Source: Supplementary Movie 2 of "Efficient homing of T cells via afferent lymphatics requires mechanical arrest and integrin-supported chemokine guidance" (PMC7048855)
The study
The authors inject immune cells directly into the lymph vessel that drains into the mouse popliteal lymph node (behind the knee), and test how T cells arriving in lymph behave in the node. Lymph enters through the subcapsular sinus, a space under the collagen-rich capsule; its floor separates it from the tissue inside (parenchyma), which includes the T cell zone.

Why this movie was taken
It is part of the basic description of untreated cells. Activated CD4 T cells (green) were injected into a wild-type recipient and the explanted node was imaged by two-photon microscopy, starting about 15 min after injection. Blue is second harmonic generation (SHG) from the capsule. The file has title cards and two parts: a top view of the sinus, then a side view. Drawn lines are cell tracks, coloured by location: white, within the sinus; green, at and just past the sinus floor; red, within the parenchyma. Scale bar 50 µm. A clock is printed, apparently h:min:s; the frame interval is not stated.

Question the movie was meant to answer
How do activated T cells move in the different regions of the node, in speed, direction and path shape?

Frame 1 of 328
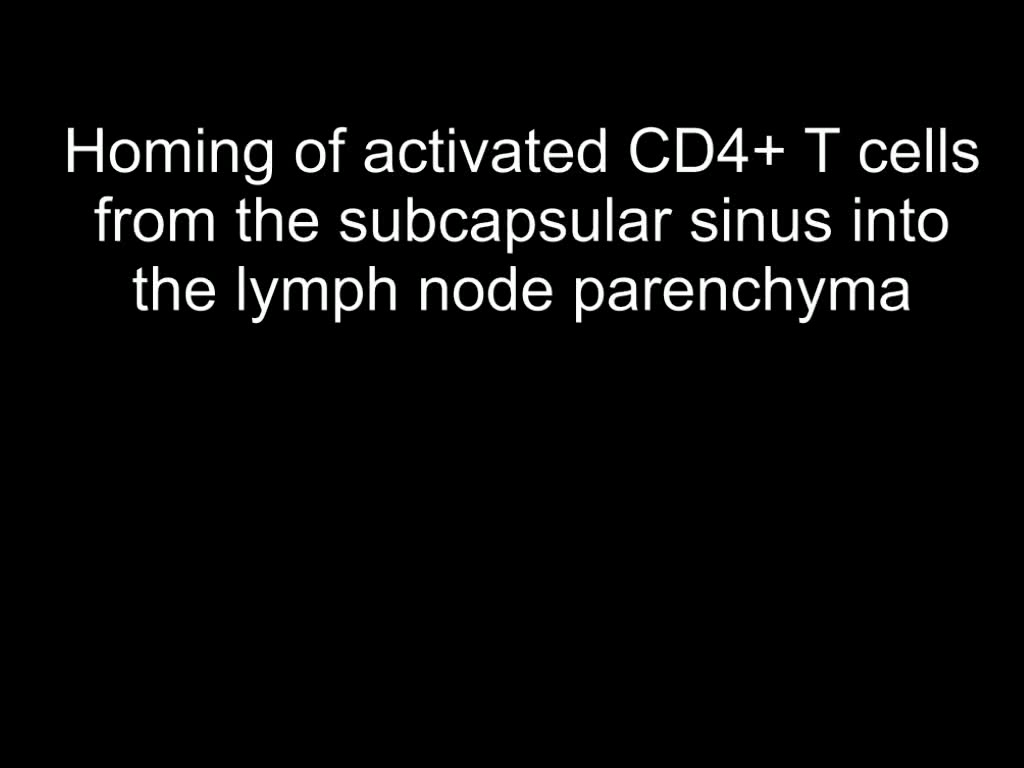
The popliteal lymph node filters lymph from the leg, and T cells leaving inflamed tissue reach it by the same route. Afferent lymph empties into the subcapsular sinus, lined by a lymphatic endothelial ceiling under the collagen capsule and by an endothelial floor with macrophages along it. To take the direct way in, a T cell must stop in this space, cross the floor and migrate to the T cell zone. That route is not open to every cell: lymph-borne naive T cells were found to enter from the medullary side unless dendritic cells came with them (PMC8231499). Dendritic cells need CCR7 to leave the sinus and head for the T cell zone, and its ligand CCL21 rises toward that zone between the follicles. ACKR4 on the sinus ceiling scavenges CCL21, but whether it shapes the gradient inside the node is debated (PMC5602158). Activated T cells may also use other receptors and integrins.

The experiment places activated CD4 T cells directly into afferent lymph and asks how they move in the sinus, at the floor and in the parenchyma. Because the node is explanted, normal lymph flow has been cut off, so sustained movement should mostly reflect the cells' own crawling. About 15 min after injection, many cells are probably still in the sinus, but this opening frame is only a title card announcing homing into the parenchyma; it shows no cells or tissue, so their starting state remains to be seen.

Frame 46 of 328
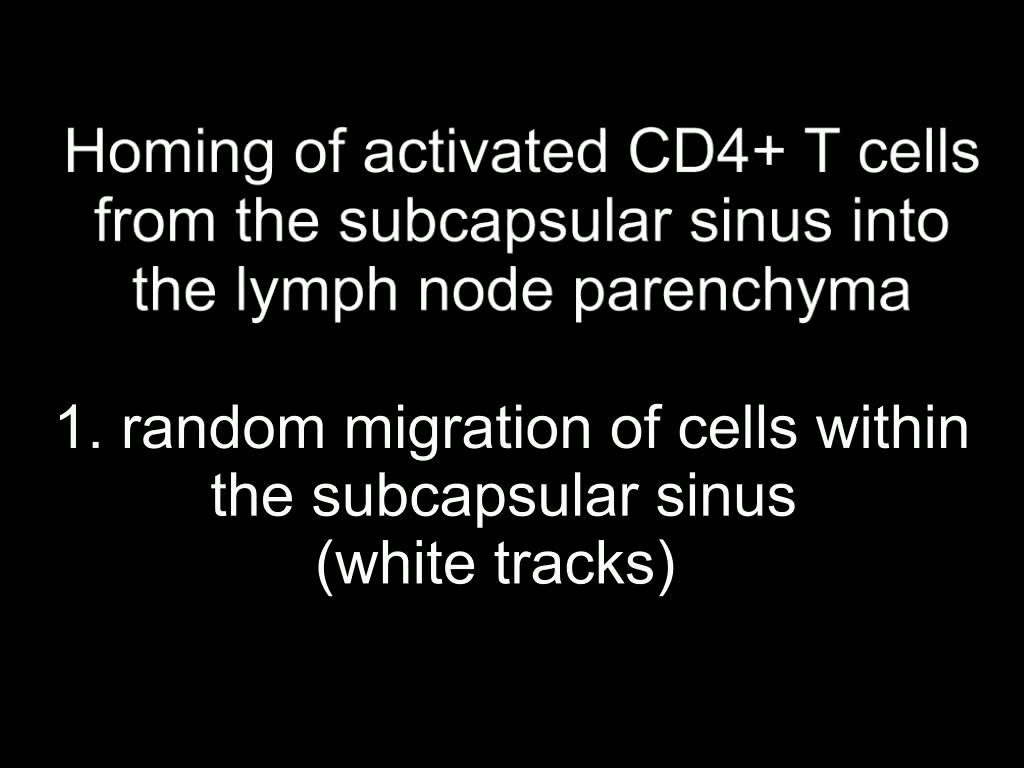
No cells or tissue are shown yet; the title card now adds the authors' own reading of the first part, that T cells within the subcapsular sinus migrate randomly. That claim still has to be tested against the tracks.

Random movement here would mean that cells crawl actively but share no heading, with paths that turn and spread in all directions along the sinus. Cells carried by residual fluid would instead drift together. A lack of shared heading would probably mean that the sinus offers little usable lateral guidance, so that each T cell searches the floor for a place to cross. It would not rule out an inward chemokine cue: in a top view, movement toward the parenchyma runs along the line of sight and is largely hidden, so directed entry has to be judged from the side view.

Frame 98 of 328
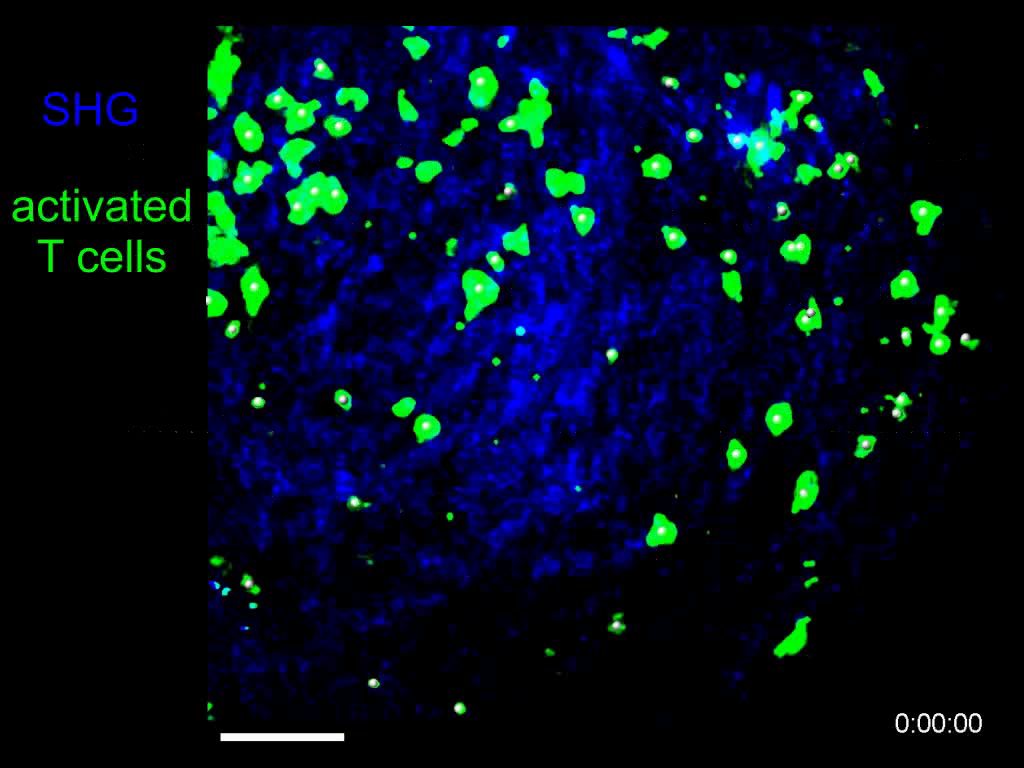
The injected T cells have reached the node and spread beneath its capsule, about 15 min after entering lymph. Dozens lie singly or in small clusters across the field, over or among the SHG-marked collagen. They are unevenly distributed, with one crowded side and a sparse central area, probably reflecting where lymph delivered them or how the sinus curves through the imaged volume.

Many cells are already irregular, with tapered ends or blunt extensions, while others are rounded. Those elongated shapes suggest that the cells have attached and polarised, with actin pushing the front and myosin pulling in the rear, as in crawling T cells elsewhere; a single time point cannot prove it. Most are roughly 10–15 µm across, as expected for activated blasts. White spots mark the cells being followed as sinus cells, but no paths exist yet at clock zero, so speed and randomness remain untested. In this top view, depth relative to the floor cannot be judged.

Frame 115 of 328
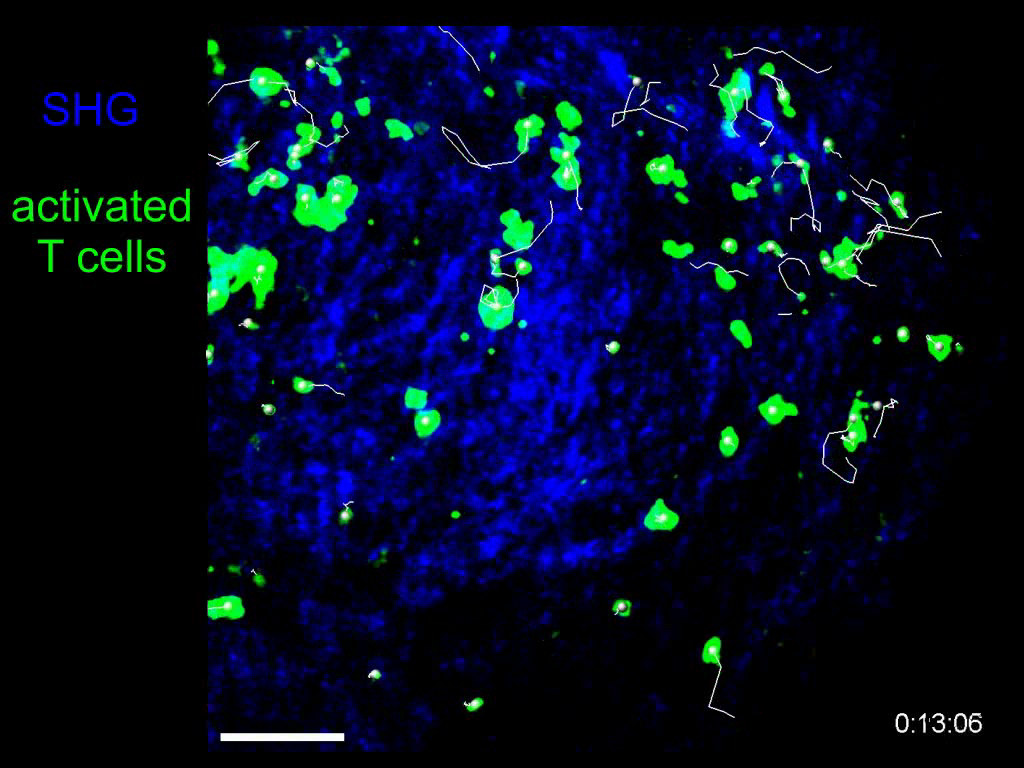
Most T cells in the sinus barely move, and the minority that crawl share no heading. Over 13 minutes about 60% of the tracked steps are slower than 2 µm/min and the mean is only 2–3 µm/min, while neighbouring movers leave paths that bend, cross and point in different directions, which argues against a common fluid drift. One of the more active cells crawls about 40 µm, at roughly 8–10 µm/min, then turns and nearly retraces its path, while a large cell nearby circles within about its own width. That large cell had a long tapered end early on and later rounded up, so cells probably rebuild their actin front and contractile rear as they turn.

Some cells that stay put are small and round, others are clustered, and some keep an irregular outline, so a polarised shape does not by itself predict displacement. Stationary cells may be held by adhesion, be probing the floor, or be unhealthy.

The crowded side thins early: its labelled area falls by over 40% in the first 6 minutes. Some of those cells may have crossed the floor, but a change in imaged depth or exit from the field would look the same. The paths fit undirected, slow lateral search, and this view still cannot show inward movement.

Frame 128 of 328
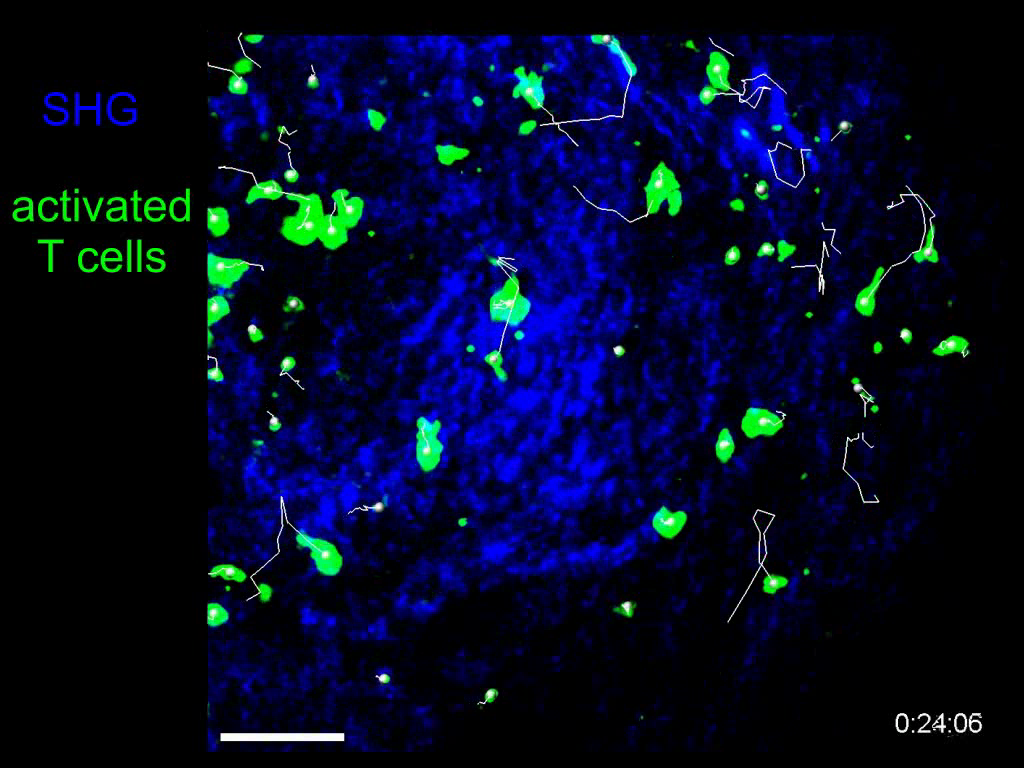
Two things limit how far sinus T cells get: most hardly move, and those that run soon turn. About two thirds of the tracked steps are still below 2 µm/min. Among the movers, one cell elongates and crawls nearly straight for about 60 µm in 5 minutes (about 12 µm/min), then reverses and goes back at roughly half that speed. Another runs some 45 µm and turns sharply. Others head in unrelated directions, again arguing against flow. Such runs and turns probably reflect a polarised actin front that holds for minutes, then collapses and re-forms elsewhere. For the moving cells, small-scale paths are therefore persistent, and randomness emerges from the turns.

A small cell passes the large central cell at roughly 8–10 µm/min, while that cell stays near its spot but reshapes repeatedly. Small round cells still barely move, and a clump stays together as a neighbour reaches it, consistent with local adhesion.

Fewer cells remain in view, though the formerly crowded region changes little now compared with its early thinning. Some may have crossed the floor, but leaving the imaged volume would look the same here.

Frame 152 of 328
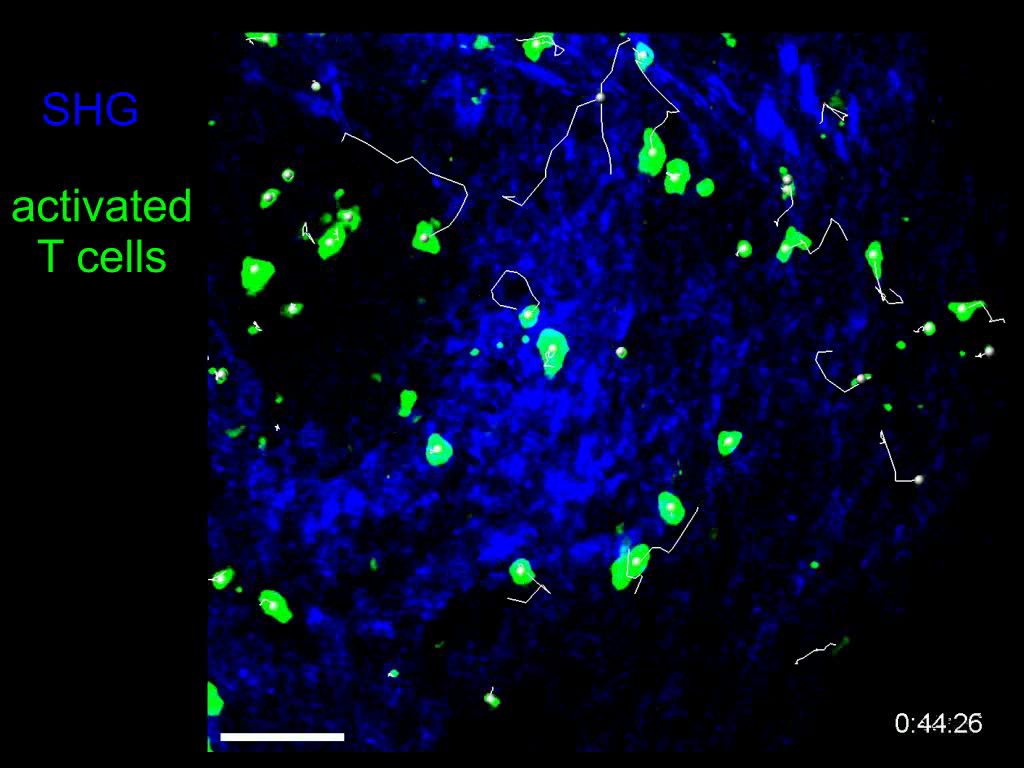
The motile sinus T cells keep searching in persistent runs broken by turns, and contact with a neighbour delays some without necessarily trapping them. A cell leaves the side of the clump, crawls about 50 µm at roughly 7 µm/min, then hooks back. Another runs some 80 µm in 13 minutes and stalls. A third elongates, touches a stationary cell and moves past it, so some adhesions are brief. They remain a minority: about 70% of tracked steps are below 2 µm/min.

The small cell that passed the large central one reverses, loops and ends beside it again. One return could be chance or local attraction. The large cell, nearly fixed until now, stretches and shifts about 25–30 µm in 7 minutes, then settles again, so a cell that has stayed put can resume moving.

The formerly crowded side empties further, and fewer cells remain in view. Entry through the floor is possible, but the SHG pattern also changes, so tissue shifting in depth could remove cells from view. The clump loses about a third of its visible area only in the last 50 seconds, too briefly to tell departing cells from a change in imaged depth.

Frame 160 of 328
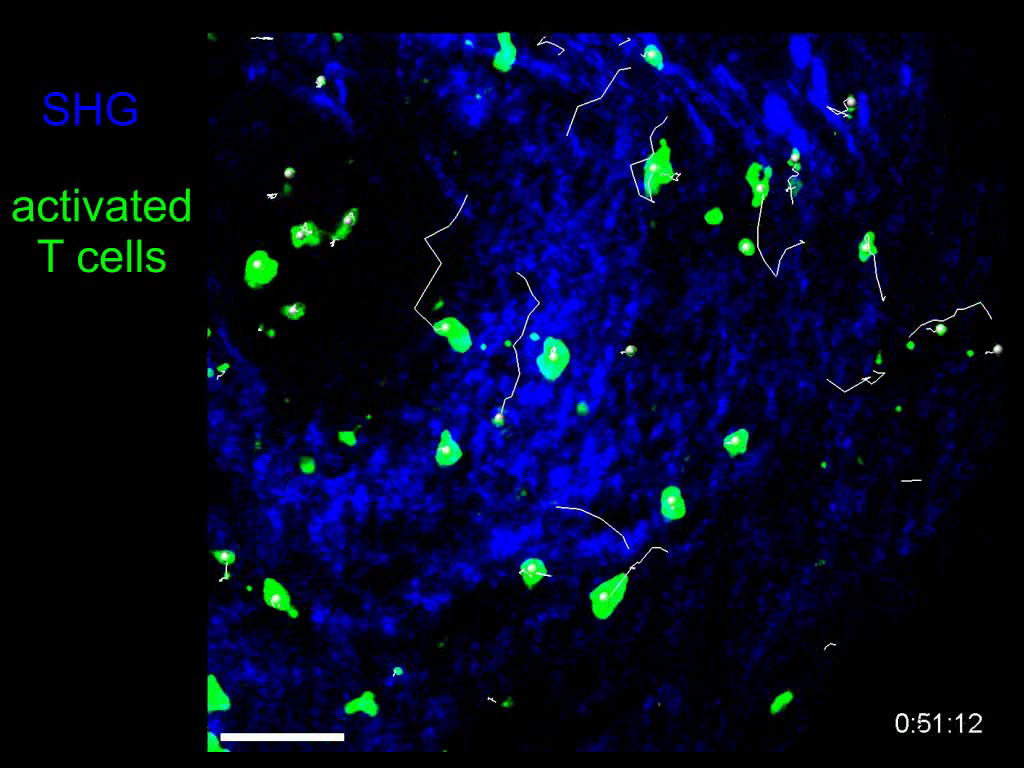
The moving sinus T cells still turn often, and no heading is shared across the field. One crawls about 50 µm in under 7 minutes (about 7 µm/min), bending twice and stopping short of the large central cell. Another reverses, then runs back at roughly 9 µm/min with a branched front, as if competing protrusions are reselecting its direction.

The small cell squeezes past the large central one and keeps going, covering about 45 µm, so its earlier return was probably chance rather than stable attachment. It also becomes smaller and dimmer, perhaps moving deeper, though this view cannot confirm entry. Two other cells meet and overlap; one has just looped back, and they may be adhering or lying at different depths. Most tracked cells, including the large central one, stay nearly in place while these few move, so motility differs strongly between individual cells.

The clump repeatedly broadens and shrinks from minute to minute, then fades and partly returns as two bodies. Such swings probably reflect cells moving in and out of the imaged depth, so they are weak evidence for cells crossing the floor.

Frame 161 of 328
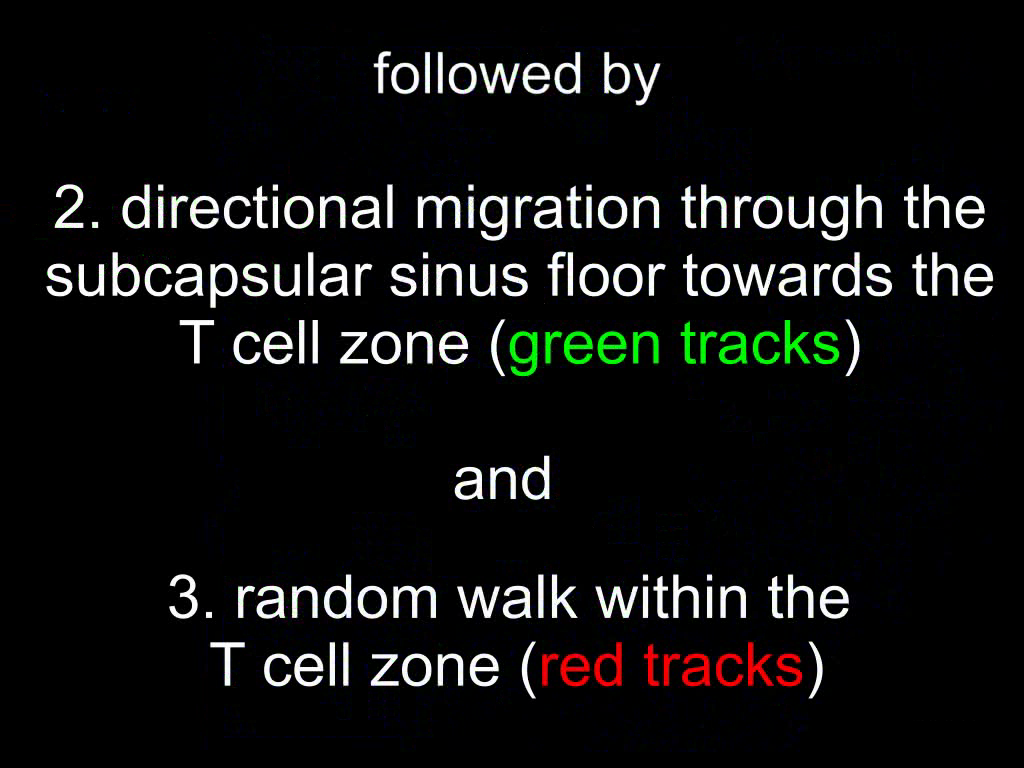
No T cells are shown here. The card gives the authors' reading of the next part: directed migration through the sinus floor, then a random walk in the T cell zone. The top view ended at about 51 minutes with many tracked cells still in the sinus, so entry is not quick for all of them.

If the claim holds, T cells switch behaviour twice. A steep inward CCL21 gradient near the floor could align their fronts through CCR7. Deeper in, known stromal networks display CCL21 widely, which could keep cells fast without giving one heading, and that would suit scanning many dendritic cells.

The side view should then show straighter, mostly inward paths at the floor and turning paths beyond it. Squeezing through a narrow gap could also straighten a path, and picking out cells that cross favours inward tracks, so any cells turning back into the sinus will matter.

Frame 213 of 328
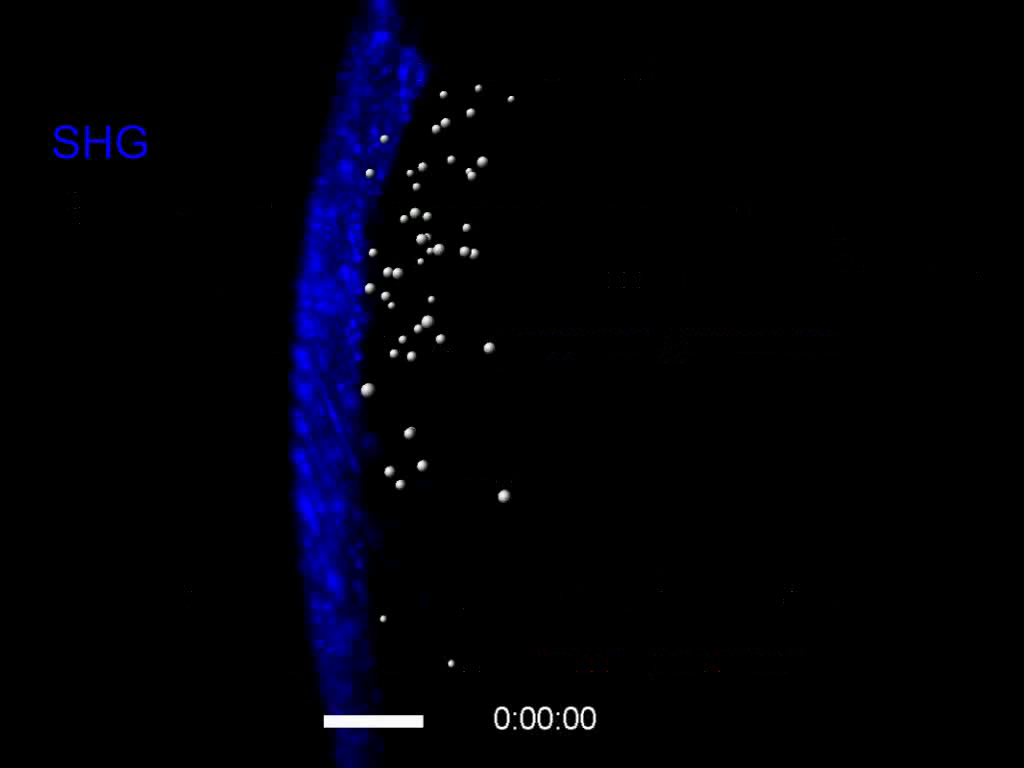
The T cells start this side view gathered on the inner side of the capsule, as expected for cells that came in with lymph rather than from blood vessels deep in the node. Some forty tracked cells lie between the SHG-marked collagen and roughly 70 µm inward, most within about 50 µm, and none deeper. Only position markers are shown, so cell shape and untracked cells cannot be judged.

That spread is wider than a subcapsular sinus usually is, so the deepest cells may already have crossed the floor. However, the floor is not marked, and the capsule curves through the projected volume, so cells still in the sinus could appear deeper than they are. White markers therefore do not by themselves prove sinus location.

The clock is back at zero with no paths yet, so direction remains untested. Inward movement now runs across the view, where it can be measured.

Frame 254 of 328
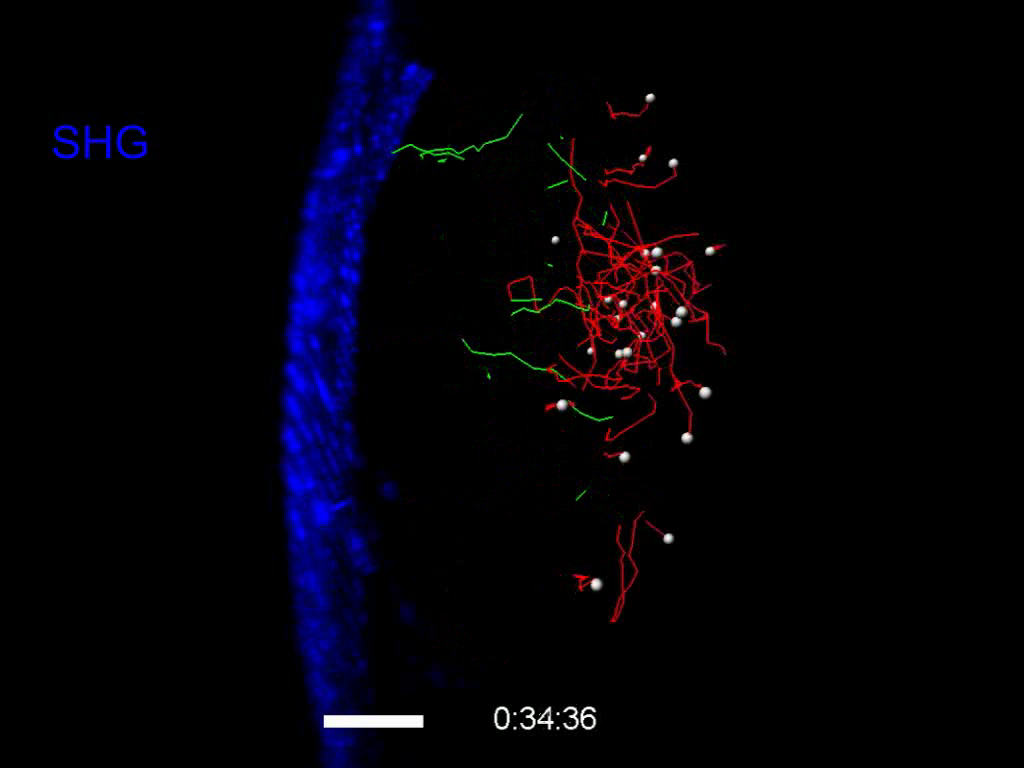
The T cells move inward as a front, then lose their common heading deeper in the node. In 35 minutes the centre of the tracked population shifts from roughly 25 to 140 µm inside the capsule, about 60 µm of it in the first 12 minutes and the rest more slowly. On the outer, floor-crossing paths some 80% of steps point inward, at about 6–8 µm/min along the path and 4 µm/min net inward during those first minutes; one cell covers about 55 µm nearly straight in 6 minutes. The capsule shifts by only about 6 µm, so tissue drift does not explain this. The alignment lasts to roughly 100 µm deep, too far for squeezing through one gap, and favours an inward cue, possibly CCL21 sensed through CCR7, untested here.

Deeper paths cross, loop and run sideways, and beyond about 140 µm inward and outward steps are nearly balanced. The cells there also slow on average, though not all do: one runs about 50 µm parallel to the capsule in 6 minutes, then turns back, so it lost inward heading without losing speed. That suits scanning.

Entry is not uniform: a few cells linger near the capsule beyond 20 minutes, and one crawls some 50 µm along it in 15 minutes, ending in a zigzag over it. No tracked cell is left within about 60 µm of the capsule after 28 minutes. Tracked cells first rise from 46 to over 60, then fall to about 24 while old trails fade, so the emptied outer zone partly reflects tracking.

